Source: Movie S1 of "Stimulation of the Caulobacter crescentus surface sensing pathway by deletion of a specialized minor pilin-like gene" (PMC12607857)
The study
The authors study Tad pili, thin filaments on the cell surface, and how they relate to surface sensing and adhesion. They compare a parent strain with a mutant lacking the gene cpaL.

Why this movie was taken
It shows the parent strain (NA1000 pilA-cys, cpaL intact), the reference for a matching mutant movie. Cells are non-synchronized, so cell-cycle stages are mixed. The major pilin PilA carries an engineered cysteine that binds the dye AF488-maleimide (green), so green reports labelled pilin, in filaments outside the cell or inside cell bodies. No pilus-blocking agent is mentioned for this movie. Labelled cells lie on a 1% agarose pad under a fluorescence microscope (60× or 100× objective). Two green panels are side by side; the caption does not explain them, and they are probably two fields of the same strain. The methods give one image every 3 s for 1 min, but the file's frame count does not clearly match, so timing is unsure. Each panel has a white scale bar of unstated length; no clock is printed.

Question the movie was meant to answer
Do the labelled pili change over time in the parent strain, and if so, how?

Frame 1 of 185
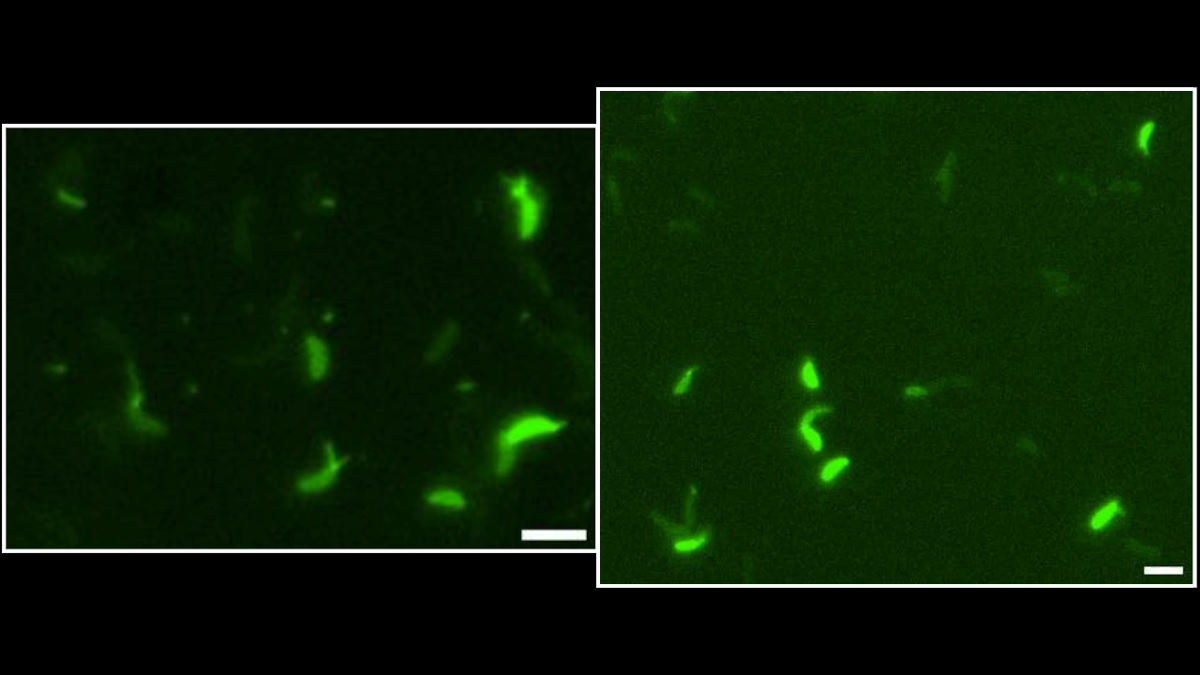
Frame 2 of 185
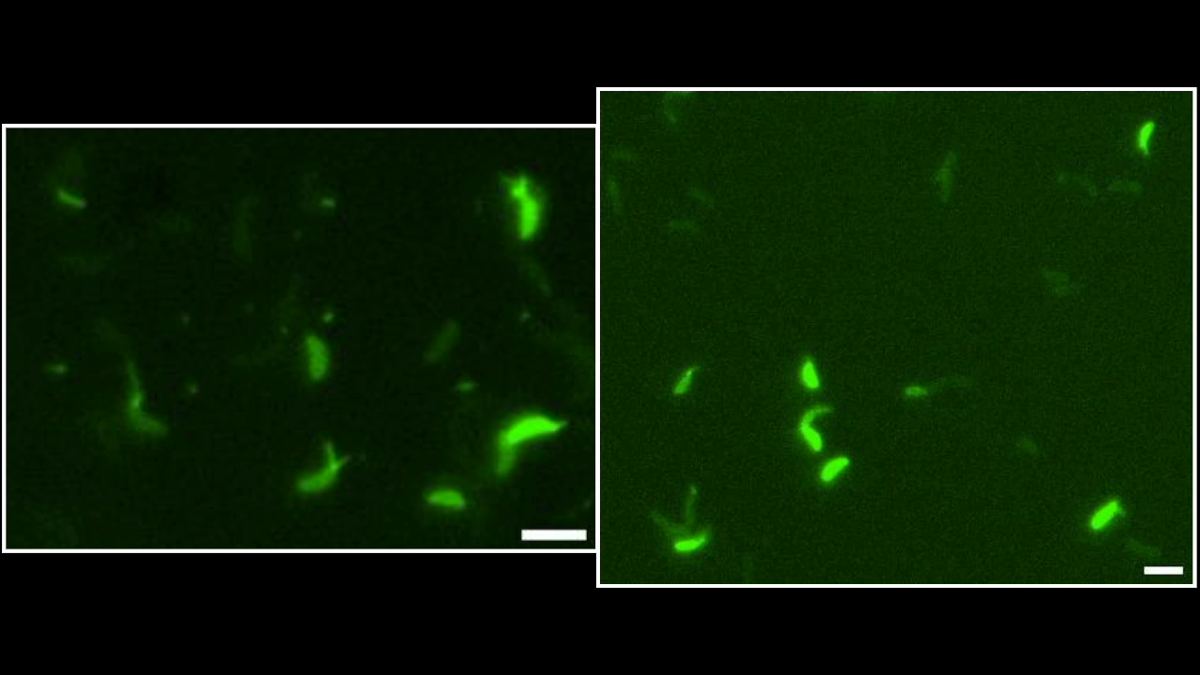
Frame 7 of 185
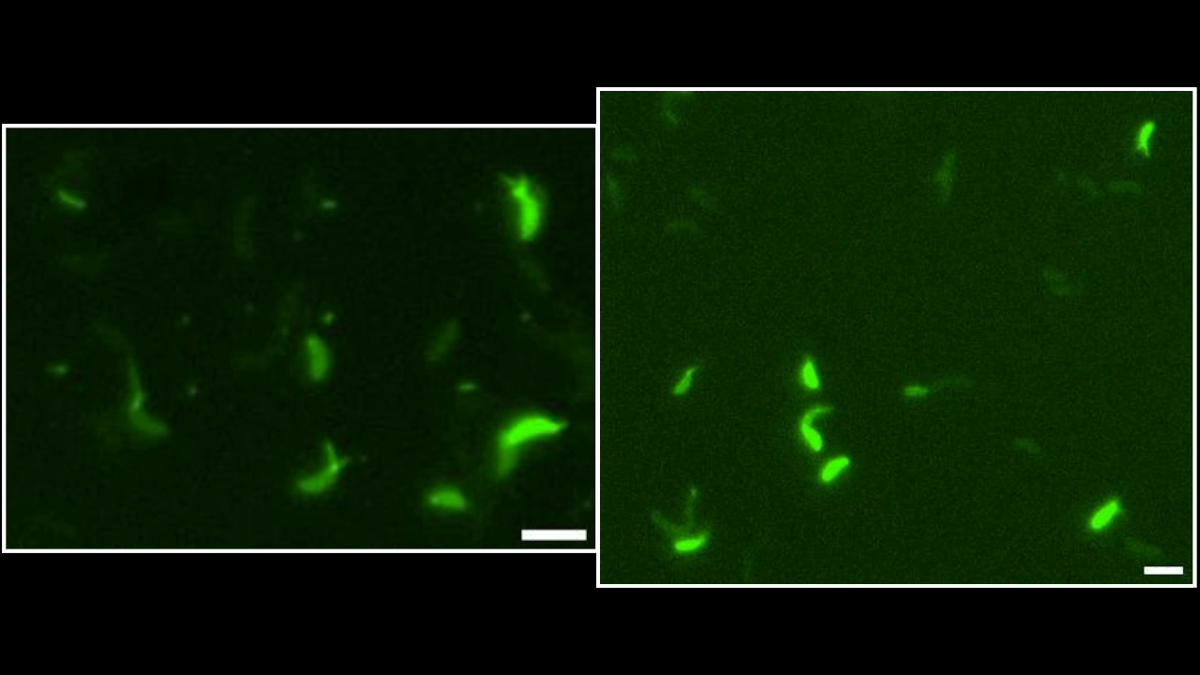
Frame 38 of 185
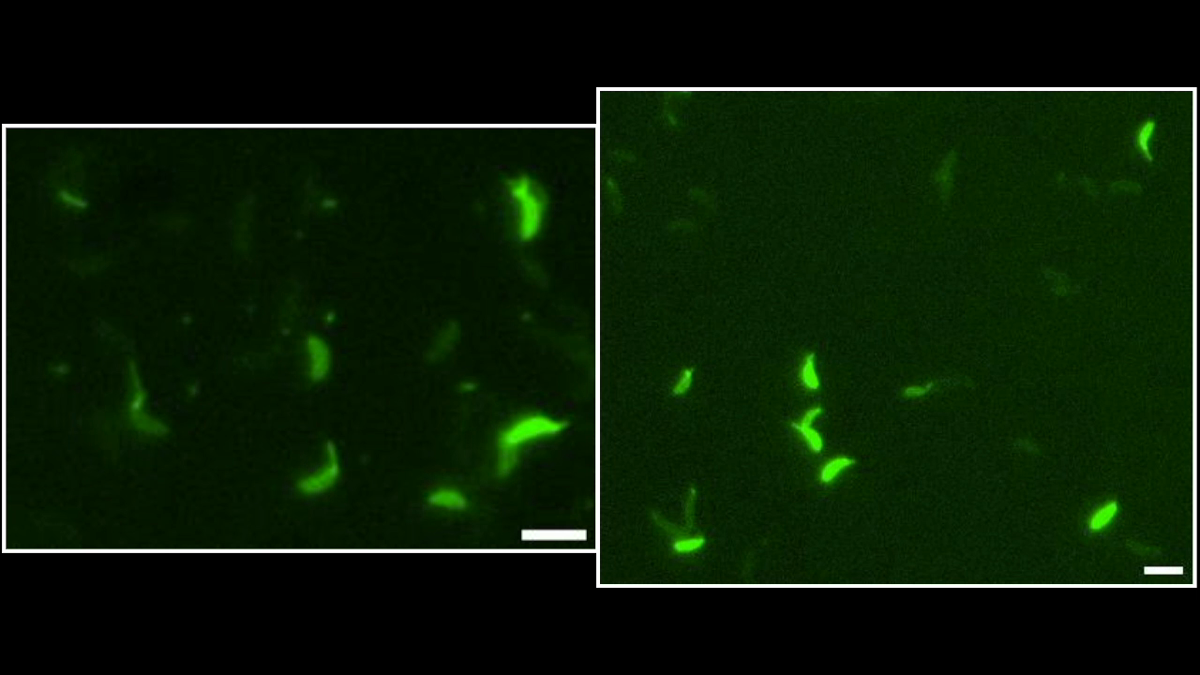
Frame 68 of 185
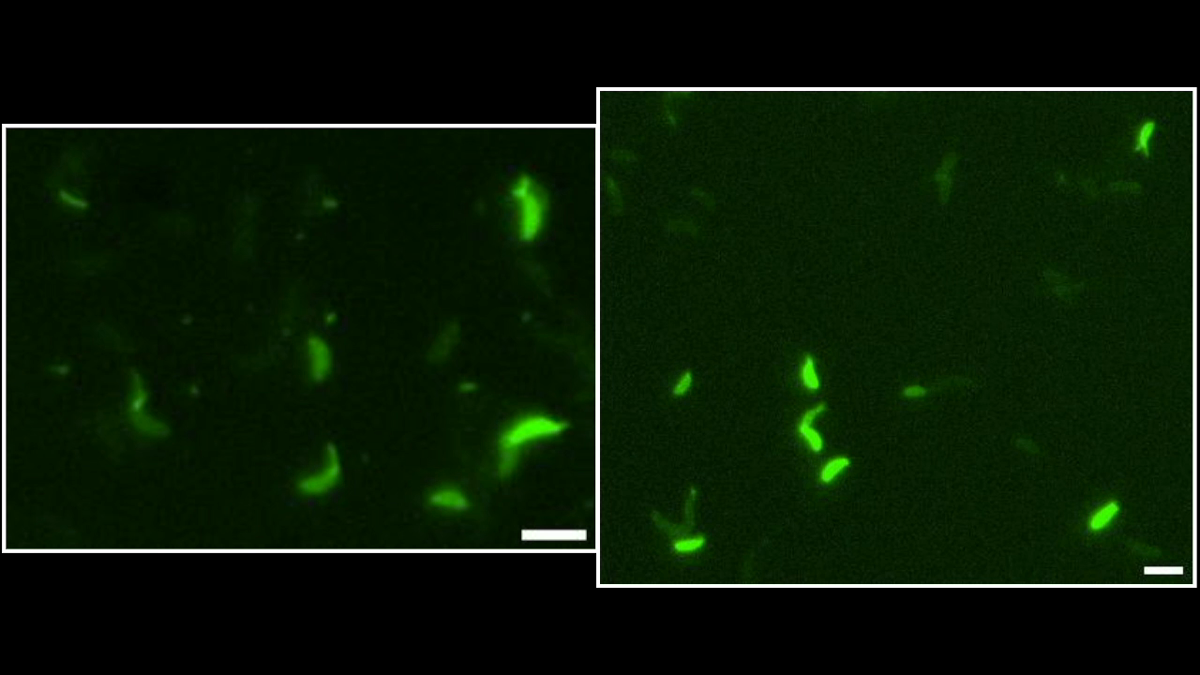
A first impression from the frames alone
Two filaments at one pole trade growth: one lengthens while the other shortens, in both directions. Seen: the pole forks, the second prong grows then withdraws while the main filament keeps growing, and later a second prong lengthens while the main filament shortens. Both are gone by about 42 s. Inference: separate machines may draw on one limited pilin pool, or a motor such as CpaF may switch between neighbouring machines, so one retracting pilus could feed the next. Chance overlap of two independent cycles would look the same in one cell.

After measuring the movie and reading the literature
Two pili share a pole; trading not established
In one bacterium, two hair-like filaments at the same end each grow and shrink, sometimes together and sometimes in opposite directions, which does not show that one feeds the other.

What could not be tested comes first: one cell cannot show that two pili are coupled or uncoupled, and neither the pilin pool nor the motor CpaF is visible. Many forked poles would be needed.

Caulobacter Tad pili extend and retract. The first reader saw two filaments at one pole trade growth and proposed a shared pilin pool or a switching motor.

The fork is real. The movie contains 31 distinct images, each held six frames. In the upper-right cell, two peaks of brightness stand apart around the pole in images 2-4 and 11, far above noise, so this is not one filament swinging. Splitting of a bundle is not excluded.

Trading is only part of the story. In images 0-3 both filaments lengthen. In images 3-5, where the reader saw the main one keep growing, both shorten. From 5 to 12 they move in opposite directions, clearly only in 8-12. Then both shorten. Overall 8 of 15 steps are opposite and 7 of 15 the same; with both above the measuring floor, 3 of 8 are opposite. Length correlation is -0.25 (p=0.37), step correlation -0.06 (p=0.84). Summed length varies about threefold, and its variance is close to that expected without coupling.

One measurement goes against independence. The seven opposite steps come in a row, and simulated independent filaments with hand-chosen cycles do this in only 1.7-8.3% of pairs, depending on settings. My earlier simulation tested shorter runs and was too lenient. The run was picked after seeing the trace and includes three steps near the floor. The total count of opposite steps, and the correlation, are ordinary in the same simulations.

In 2 of 2 other measurable forks there is no sustained trade: one filament retracts beside a nearly unchanged neighbour, and in one cell that neighbour later retracts with nothing growing in exchange. A third candidate changes sign with threshold and is not counted. The mutant movie showed no forked pole in the cells examined, so it gives no test.

The paper reports multiple pili in 29% of piliated parent cells, dynamics consistent with earlier work, and a pilin-pool argument for the mutant. Figures 1, 2 and S3 are static. The nearest paper opened, PMC6581867, describes cycling Tad pili and multiple pili per swarmer but no pairs. Three possible precedents could not be opened.

Conclusion: two cycling pili at one pole, most simply independent (about 75%). Strict trading of visible length is excluded in this cell; weak coupling is not.

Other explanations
(1) Shared limited pilin pool: about 12%. For: images 5-12, especially 8-12; the source paper argues that a larger pilin pool per filament may lengthen ΔcpaL pili. Against: joint growth in images 0-3, joint shrinkage in 3-5 and 12-14, sum not conserved, 2 of 2 other forks without sustained trade. A pool hidden in the cell body is not measured, so a non-constant visible sum rules out only strict trading.
(2) CpaF alternating between neighbouring machines: about 5%. For: one motor drives both directions. Against: both filaments move in the same step in 7 of 15 steps. Motor occupancy is invisible here.
(3) A bundle splitting, or one filament swinging between images: about 6%. Against swinging: two simultaneous peaks in 4 images. Bundle splitting is not excluded; no three-dimensional imaging.
(4) Focus, bleaching or compression: about 2%. Background falls from 44 to 22 but lengths are background-subtracted and scaled to cell brightness, and both rises and falls occur.

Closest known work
Nearest opened: PMC6581867 (passages and abstract): C. crescentus Tad pili undergo repeated extension-retraction cycles and swarmers carry multiple pili; same filaments and organism, but no paired traces found. What is left as new is only a pair of length traces at one pole, in one cell.
PMC12607857 (source, passages): multiple pili per parent cell, pool argument; no pairing.
PMC13170226 (opened, passages): an average of two pili per NA1000 piliated cell, several filaments per pole in hyperpiliated cells by cryo-ET; static.
PMC11300603, PMC12019362 (opened, passages): CpaF works in both directions; no switching between machines found.
PMC8282333, PMC8213720 (opened, keyword passages): labelled pili in Vibrio and Acinetobacter; no coupling statement found.
Could not be opened: PMC5805138, PMC7923367, PMC34454. I recall the last as describing pili that act independently on one cell; unverified lead. Absence in my searches is therefore weak evidence.

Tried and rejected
Treating movie frames as samples (each image held 6 times; reduced to 31). Swinging filament (two peaks at once). Constant total length (varies threefold). Integrated intensity (r positive, not significant). Middle cell of the right panel: looked like trading by eye, but r is -0.54 at threshold 0.2 and +0.20 at 0.3 and the broad arm may not be a pilus, so it is left as ambiguous and not counted either way. First simulation replaced by a check, which used the actual 7-step run. Left-panel images after 20 dropped (frozen). Corner-cell images 16-30 not paired, because the prong lies between the two angular sectors. Movies S3 and S4 not opened: holdfast, not pili.

